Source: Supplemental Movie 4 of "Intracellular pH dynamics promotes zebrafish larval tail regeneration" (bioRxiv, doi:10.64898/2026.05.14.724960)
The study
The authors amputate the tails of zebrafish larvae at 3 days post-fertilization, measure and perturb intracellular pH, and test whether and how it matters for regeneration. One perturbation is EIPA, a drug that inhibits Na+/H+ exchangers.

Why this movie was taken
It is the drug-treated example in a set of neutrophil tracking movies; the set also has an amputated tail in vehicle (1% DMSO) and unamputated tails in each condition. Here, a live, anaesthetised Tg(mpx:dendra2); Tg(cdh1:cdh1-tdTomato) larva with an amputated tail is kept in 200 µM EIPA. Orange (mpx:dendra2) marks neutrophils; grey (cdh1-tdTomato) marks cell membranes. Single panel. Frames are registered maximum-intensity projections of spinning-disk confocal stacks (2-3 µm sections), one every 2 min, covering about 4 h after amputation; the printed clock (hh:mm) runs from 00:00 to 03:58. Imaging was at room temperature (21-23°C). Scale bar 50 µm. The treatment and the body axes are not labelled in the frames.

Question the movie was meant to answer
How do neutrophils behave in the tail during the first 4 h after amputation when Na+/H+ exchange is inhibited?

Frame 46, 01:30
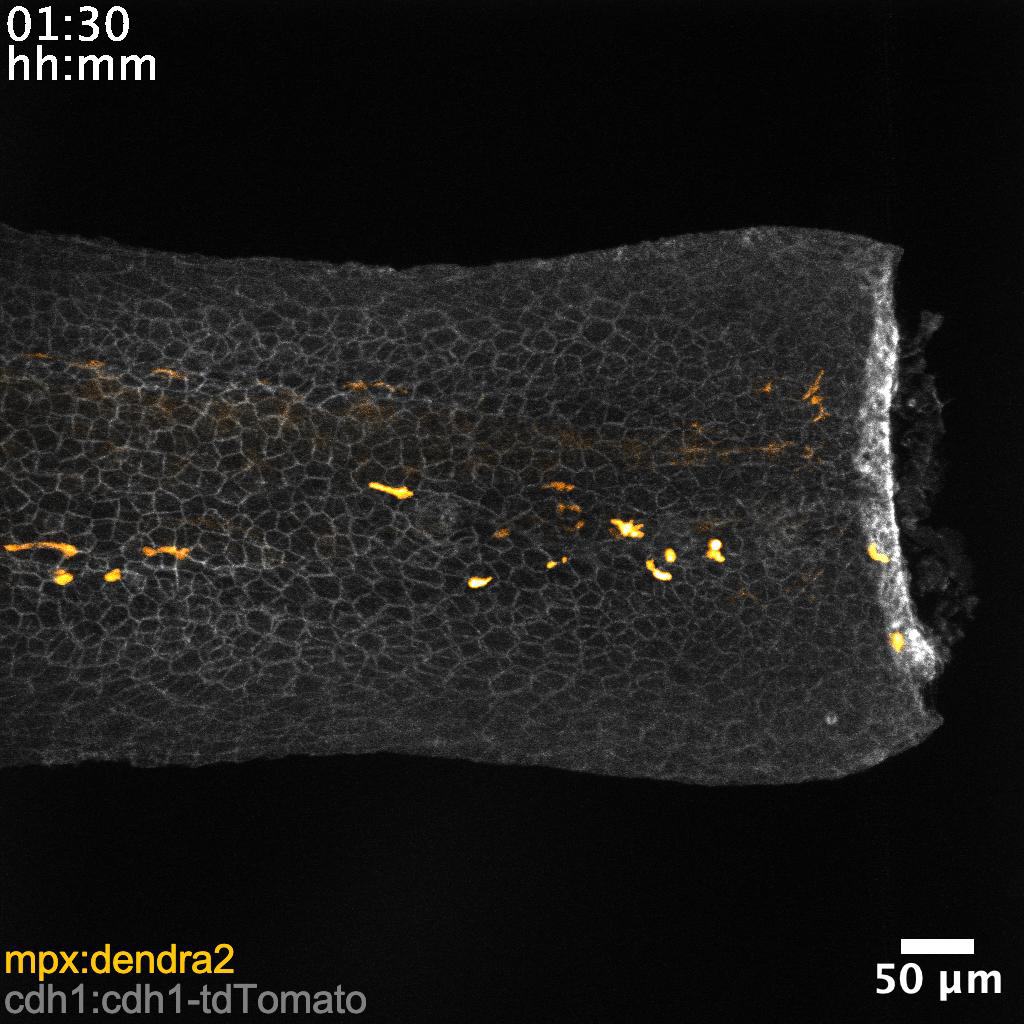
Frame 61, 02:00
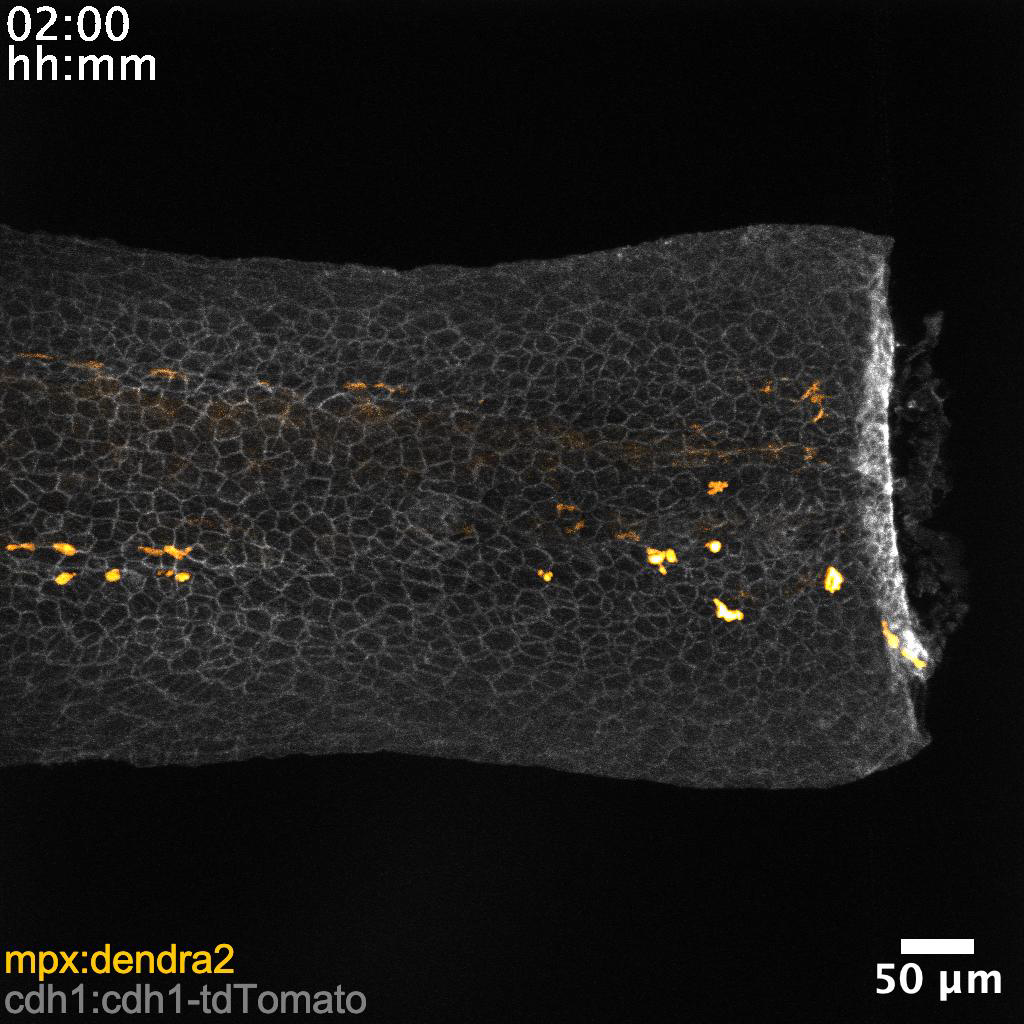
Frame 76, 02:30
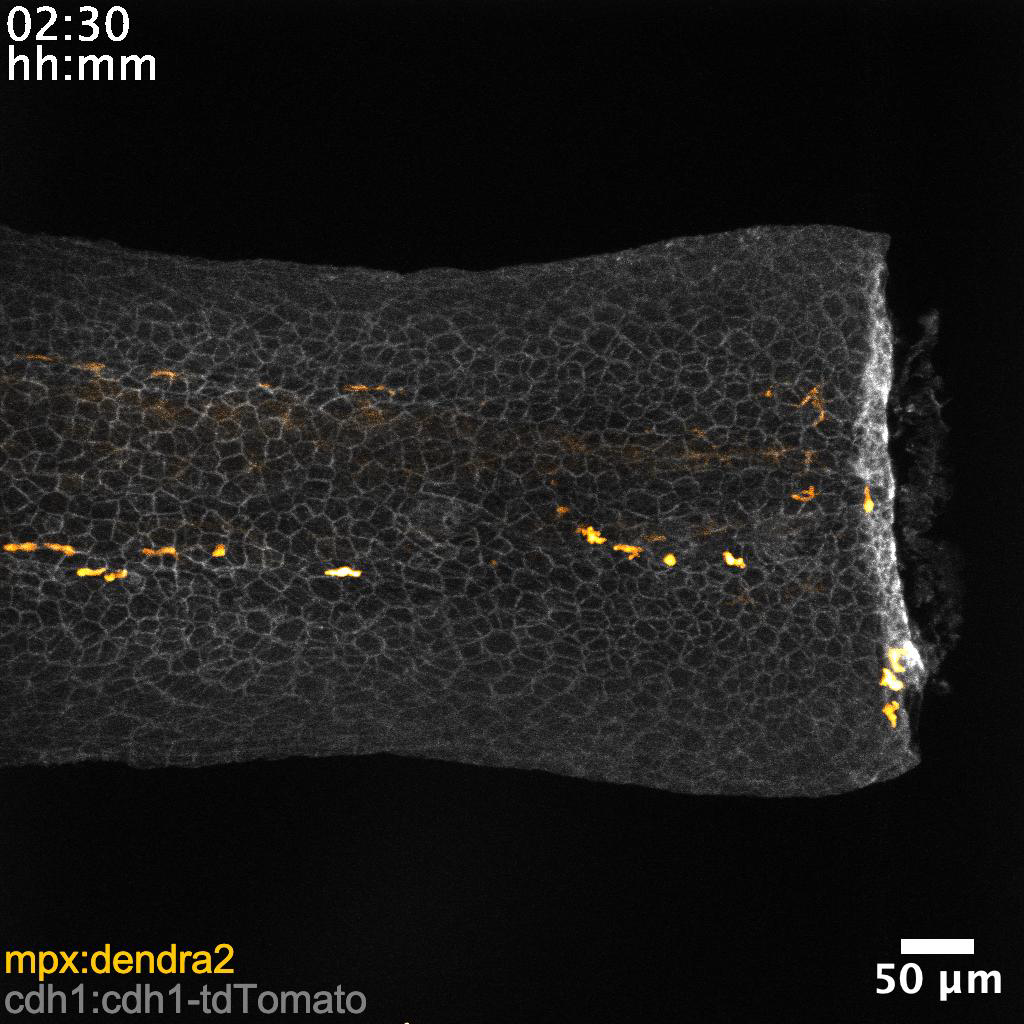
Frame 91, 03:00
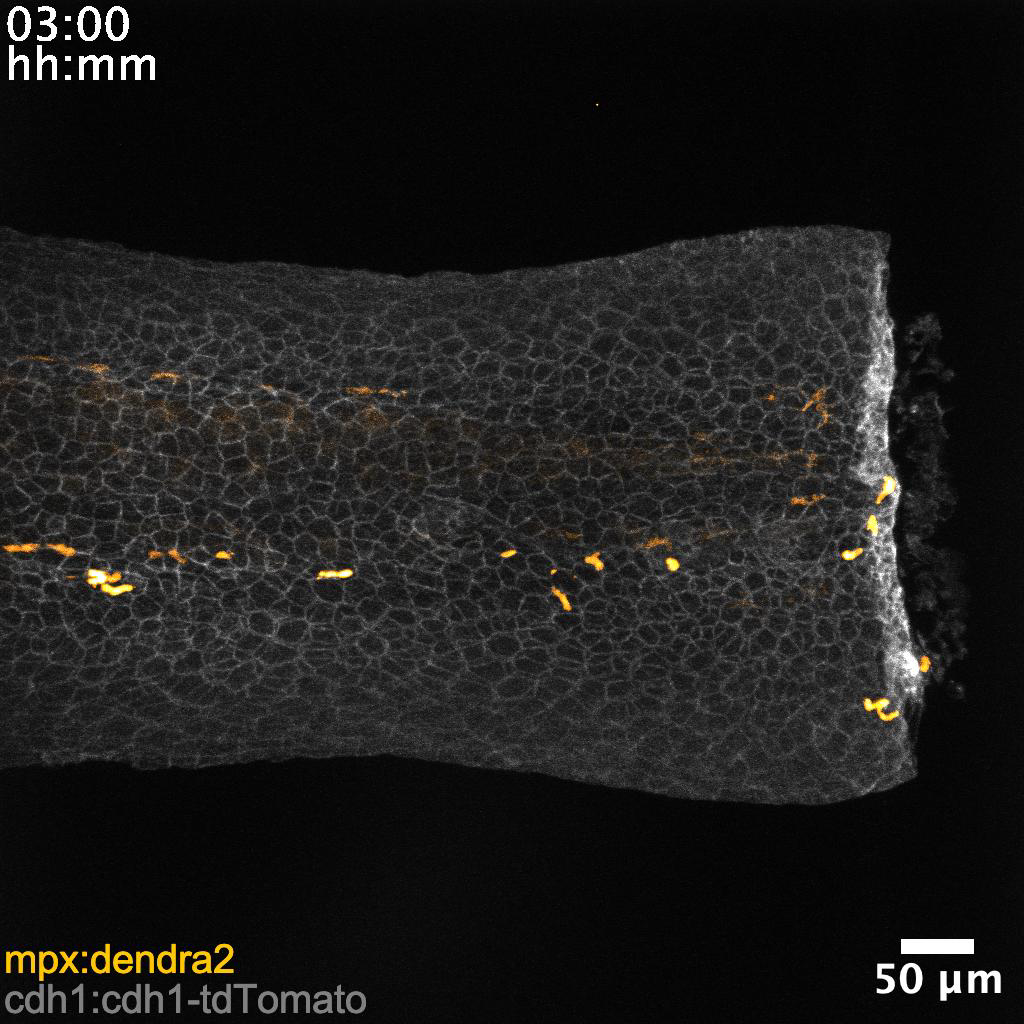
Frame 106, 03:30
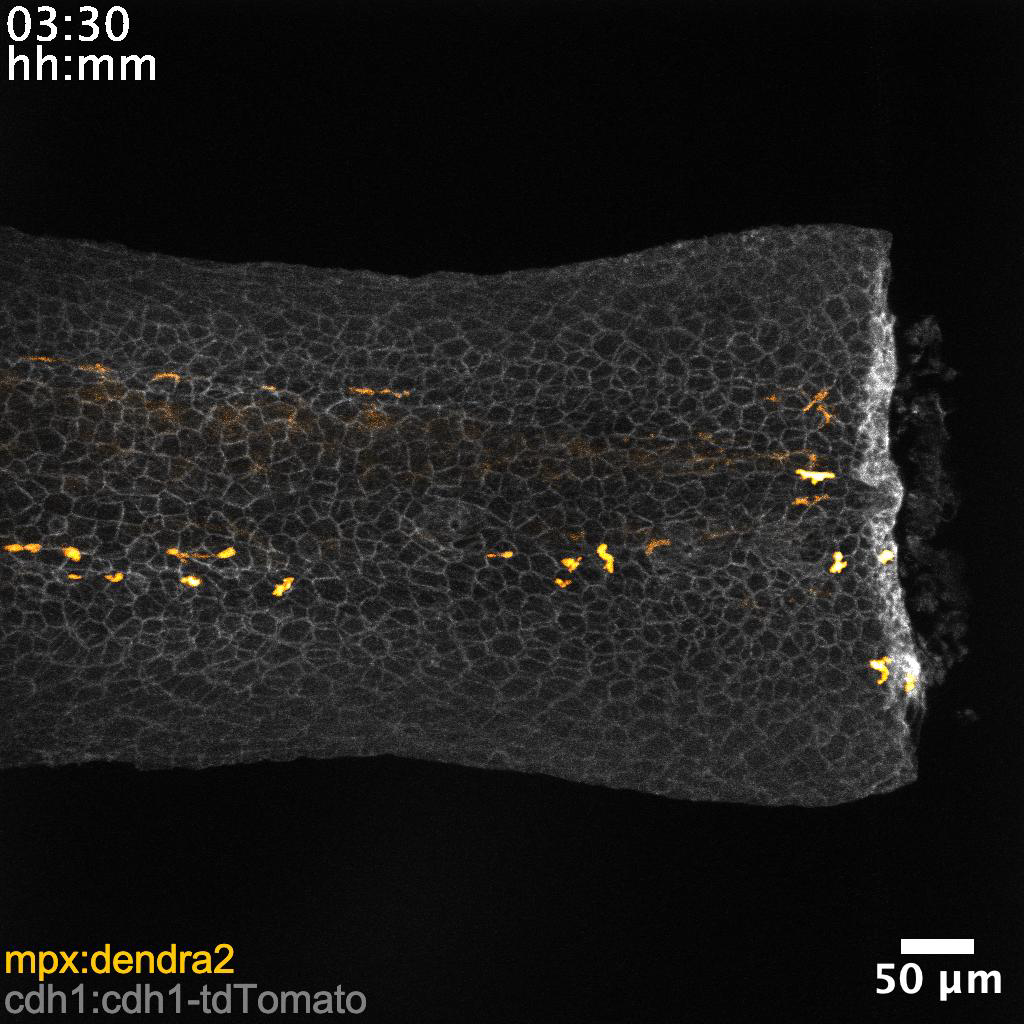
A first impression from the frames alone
Rim neutrophils use only the ventral half of the wound and turn back near the body axis. Seen: every bright neutrophil in the margin stays ventral to, or at, the body axis for almost 3 h. Cells running dorsally along the rim stop or reverse near mid-margin. The one that gets slightly dorsal of the dome (about 03:24) then leaves proximally instead of continuing along the dorsal rim. The dorsal rim is Cdh1-dense and equally cut. Inference: the ventral origin of the cells explains where they arrive, but not why patrolling cells fail to spread dorsally in nearly 3 h. The axis (notochord stump, dome, a break in the rim) may be a barrier, or the attractive source may be ventral, such as the ventral bulge.

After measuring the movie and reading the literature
Wound neutrophils stay ventral in one drug-treated larva
In one larva kept in a Na+/H+ exchange inhibitor, none of the few neutrophils that reached the cut tail edge from the ventral side spread along its dorsal half, but so few cells arrived, so late and so far ventrally, that this needs no barrier, and neutrophils in the one control larva do cross the body axis.

What could not be tested comes first: there is only one amputated EIPA larva, and no ROS or chemokine signal was imaged in it. The cause of the pattern is inferred.

The core of the observation holds in this larva. Of 11 rim track segments (about 6-8 cells) that enter ventral of the axis, none gets more than 14 µm dorsal of it. Of 215 motile detections within 41 µm of the rim, none lies that far dorsal. Brightening reveals no hidden cells; the dim dorsal marks are stationary.

'Turning back at the axis' is weaker. The first two runners turn about 48 µm short of it. One track comes within about 8 µm and drifts back. One cell passes the dome to its dorsal lip, leaves proximally, turns around and returns to the lip by the end; I followed it frame by frame. So the behaviour rests on about two cells.

The one vehicle larva rules out an absolute barrier. A neutrophil runs from the ventral group to the dorsal rim within minutes of the cut. With the bead fully formed, one cell crosses ventral to dorsal and another dorsal to ventral. Tracking lists crossings in 5 of 40 rim tracks.

The first reader argued that ventral origin explains arrival but not failure to spread. Measurement does not support this. At the first frame 14 of 15 bright blobs in the EIPA larva are ventral and the other is a stationary mark; in vehicle 5 of 18 are already near the axis and one is dorsal. EIPA cells reach the rim after about 70 min, 130-160 µm ventral of the axis. Barrier-free simulation from these entry points gives a median of 0-1 segments reaching the dorsal side, and none is observed (P 0.47-0.50). In vehicle the same model expects 4 of 16 and 3 are observed.

This shows that a barrier is not needed, not that it is absent: a barrier would also give 0 of 11. Two results lean the other way. Vehicle crossings (5) are at the low end of the simulated range (4-12), and EIPA rim cells here are not slower than vehicle, unlike the paper's group result.

A ventral attractant remains possible. The paper reports that EIPA shifts CellROX to ventral-only (17% to 31%) and suspects stronger ventral ROS by the caudal vein. Its D/V plot sets starts to zero, so side is lost; its 24 h counts are not split by side. Published tracking shows tail-wound neutrophils using mainly the cardinal vein.

Verdict: real one-sided occupancy in one fish, no evidence for a barrier, an ordinary explanation sufficient but unproven. Scoring side in the authors' 12 fish per group would settle it.

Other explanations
1. Axis or notochord dome as a barrier. General, absolute barrier: under 3%, because vehicle cells cross. Seen by eye: ventral group to dorsal rim in f3-6 before the bead forms; ventral to dorsal base through the formed bead in f71-76; dorsal lip to ventral base in f92-99. Tracking lists 5 of 40 vehicle rim tracks with crossings; identity swaps in clusters are possible. A partial or EIPA-only barrier is not excluded, about 10%: 1 EIPA cell waits near the axis and drifts back, 1 stays at the dome lip and goes no further, and vehicle crossings are at the low end of the simulation.
2. A ventral attractive source (ventral knot at y about 660, or stronger ventral ROS). About 20% as a contributor. For: several rim cells linger at the knot; the paper's CellROX is ventral-only in 31% of EIPA against 17% of DMSO tails, and dorsal-only in 2% against 10%. Against: CellROX was read at 15-30 min in other larvae, while rim cells here arrive after 70 min; no signal imaged here; not needed by the simulations.
3. Hidden dorsal rim cells. Under 3%: none at gain x3, and cells are visible over the equally bright ventral rim.
4. EIPA slowing. Reported by the paper for 12 fish per group, but this pair goes the other way: EIPA rim cells have higher median speed (3.3 against 2.8 µm/min) and larger 20-min D/V displacement (31 against 26 µm rms). Not supported here.

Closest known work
Nearest opened outside the source: PMC7604347 (passages). After larval tail transection, neutrophils leave the caudal haematopoietic tissue and predominantly use the cardinal vein (ventral). Same: ventral supply and route. Left as new: only the rim-side count in one EIPA larva.
Source preprint (opened): narrower D/V spread of near-wound neutrophils and ventral shift of ROS under EIPA. Differs: rim occupancy by side is not scored.
PMC6167316 (opened, passages): same tail excision; the notochord bead extrudes within minutes. Identifies the dome; no neutrophil behaviour at the bead in the passages read.
PMC7917198, PMC3413999, PMC7372224: seen in search results only, not opened (tail-wound leukocyte tracking, drift-diffusion of reverse migration, swarming).
Six searches gave no paper scoring dorsal against ventral rim occupancy or axis crossing; titles and abstracts only.

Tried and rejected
Hidden dorsal cells (gain x3: none). Stationary orange marks at y 370-420 counted as neutrophils (rejected: dim, fixed from f1). They enter the wider 110 px rim window as dorsal counts and are absent from the 60 px window. Axis placement: two estimates differ by up to about 30 px in EIPA (shift-based 475-488; wound-midpoint offset) and do not change the result. Slower rim cells in EIPA: came out the other way. Simulation as proof against a barrier: rejected, too little power. A vehicle count of dorsal blobs at later frames was not used, because it includes dim pigment-like marks.

